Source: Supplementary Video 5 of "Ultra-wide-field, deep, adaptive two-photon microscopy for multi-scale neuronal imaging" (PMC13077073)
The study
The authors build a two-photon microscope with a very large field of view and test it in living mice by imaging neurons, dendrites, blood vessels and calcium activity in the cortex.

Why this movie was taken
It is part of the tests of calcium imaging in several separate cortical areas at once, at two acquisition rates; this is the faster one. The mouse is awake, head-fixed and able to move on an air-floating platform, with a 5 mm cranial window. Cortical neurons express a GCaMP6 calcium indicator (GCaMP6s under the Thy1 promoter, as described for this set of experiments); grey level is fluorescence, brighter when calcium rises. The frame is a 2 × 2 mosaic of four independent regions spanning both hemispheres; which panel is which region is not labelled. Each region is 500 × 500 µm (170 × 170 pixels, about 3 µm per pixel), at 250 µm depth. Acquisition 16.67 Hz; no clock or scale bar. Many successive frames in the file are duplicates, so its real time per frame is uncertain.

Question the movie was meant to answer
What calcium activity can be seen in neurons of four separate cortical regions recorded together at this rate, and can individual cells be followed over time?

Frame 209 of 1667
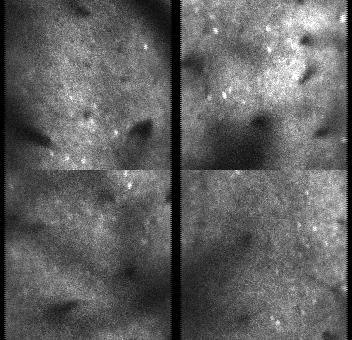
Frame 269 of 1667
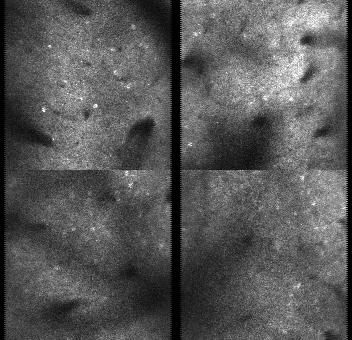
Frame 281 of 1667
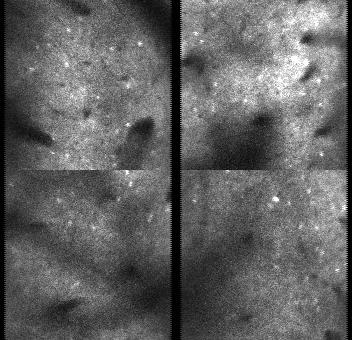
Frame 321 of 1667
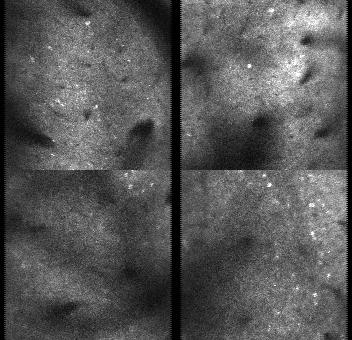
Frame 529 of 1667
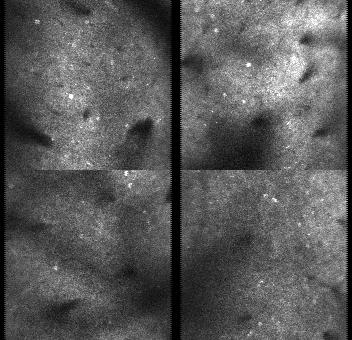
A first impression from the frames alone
Visible cells may swap in several regions at once, so a sustained depth shift could mimic state preference. In quiet sampled frames the same landmark cells recur: a weak upper-left soma near the top, an upper-right spot near the top and the lower-left pair. In several active frames (238, 321, 1441, 1453, 1522, 1525) a different upper-left soma near the top is prominent at a repeated position, along with the left-flank cell in some of them, while the left-of-centre cell is mostly quiet. The central upper-right soma also sits slightly displaced, by roughly one or two pixels, in active frames such as 321, 1441 and 1522. Inference: besides real state-dependent recruitment, the cortex may hold a different depth while the animal moves, so another optical section is sampled. The notes treat depth mainly as small and brief. The neuropil rise needs separate evidence, because a depth shift need not explain it.

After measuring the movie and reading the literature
Movement shifts the imaged plane; cells still switch
When the mouse's brain visibly shifts, the microscope probably also sees a slightly different depth, which may help explain cells that fade but does not readily explain most cells that light up.

The first reader saw different cells in quiet and active frames and asked whether the cortex sits at another depth while the mouse moves. The swap is there. The depth idea is partly supported, but cannot be settled here: there is no z-stack or structural label, and only 2 of 72 active frames match the quiet plane.

Active frames fall in three epochs when all four regions shift together. The displaced upper-right soma is part of that shift. After registration, 5 of 7 quiet landmarks fade and 11 of 11 chosen active cells brighten; the upper-right central soma and one of the lower-left pair are not state-locked.

Video 4 shows the same fields at finer sampling. In 4 of 4 panels the tissue texture departs from the quiet image during movement and returns. Blur explains much of this. Beyond blur, extra structure recurs in 24 of 24 pairs of bouts, dark structure included, but not in quiet controls, and one capillary segment shows better in both bout-pair averages. A weaker trace of it persists just after movement, above controls in three panels and marginal in the fourth. I infer a depth excursion that varies within bouts; recurring neuropil activity remains a possible contributor. Video 6 shows displacement with match loss at 519 um; the swap was not tested there.

Cells that brighten and cells that fade must be treated apart. Among 132 unselected brightening spots, brightness does not rise as the plane departs: correlation with match is positive in 81 and near zero in the median. Hand-picked active cells are nearly independent of one another within bouts (mean r 0.11). This favours real activity, although their signal is gone once the plane returns, as either account predicts.

Fading cells are ambiguous. All 7 quiet landmarks are brighter in active frames that match better, and 4 of 6 are restored when plane-matched, which favours a plane contribution. In 42 unselected fading spots the relation is weak (24 positive); 13 stay darker in matched frames, but only 5 keep half the change. The upper-left ring cell keeps its sharp outline after movement while dim, but strict matching gives 0.65 of quiet in one well-sampled window and 0.91 in another, so lasting suppression is not established.

The paper plots these fields and traces (Fig. 4d-f) and relates locomotion to activity elsewhere; I found no axial-motion measurement for its calcium movies. Focus shifts that mimic modulation are already shown with better controls (PMC7318612). This is a caution for moving-versus-still comparisons in these recordings from one instrument, and a new case of a known kind.

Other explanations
(a) Depth shift alone makes the whole swap: about 10%. For: fading landmarks track match 7 of 7. Against: 132 bright spots do not brighten off-plane; onsets differ between cells (190-250 in bout 1).
(b) Real activity plus lateral motion and blur, no depth change: about 20%. For: 1.5-2.5 px blur fits with gain near 1. Against: shared residual incl. dark-only, capillary, residual after movement.
(c) For the UL ring cell's slow recovery, residual depth creep: about as likely as lasting suppression. For: match slightly low after bouts, r=0.27 with match in quiet, recovered to 0.91 in one bout. Against: nearby puncta near normal.
(d) Hemodynamic shading: not tested; neighbouring single cells changing in opposite directions argue against it as the main cause.
(e) Spliced or duplicate frames, display scaling: no duplicates among kept frames; opposite changes within one panel argue against.
Cell onset relative to displacement does not separate these: 2 of 11 cells cross threshold before the shift in bout 1, 0 of 11 in bout 2, 2 of 11 in bout 3, single-frame thresholds.

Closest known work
Nearest: PMC7318612 (opened at passages). Running in awake mice shifts focus by several microns, raises some bouton signals and lowers others, and alters apparent correlation with speed; somata are said to be less sensitive. Same: movement-linked focus change that can mimic modulation. Differs: V1 boutons with a reference volume and vessel marker; here somata in four fields without one. Left as new: only that it probably occurs in this instrument's four-field recordings, with fading and brightening cells affected differently.
PMC12119086 (opened at passages): GFP changes at locomotion onset, mostly hemodynamic occlusion; initial fast falls in some neurons assigned to brain movement; data with visible z-motion discarded.
PMC5030095 (opened at passages): SST neurons in darkness were unresponsive, increased or decreased with locomotion, a precedent for movement-suppressed cells.
PMC6565743 (abstract only): running increases L2/3 and L5 activity in barrel cortex.

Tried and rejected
Whole-panel template correlation mixes activity with plane; replaced by local matching. Raw bout-to-bout residual r 0.26-0.61 was inflated by shared blur; 0.14-0.50 after the blur fit. A depth of 3-5 um from contrast slopes is dropped, because blur explains the slopes. Exponential recovery fits for the ring cell were unstable. The claim that this cell stays at half brightness after matched plane was narrowed: a check averaged windows; strict matching supports it in one well-sampled window and not in another. The count of bright spots with a quiet-frame excursion (124 of 132) has no noise control and is not used. Video 6: activity tracks displacement r 0.01-0.54, match -0.78 to -0.87. Checks produced no usable output and were rerun.

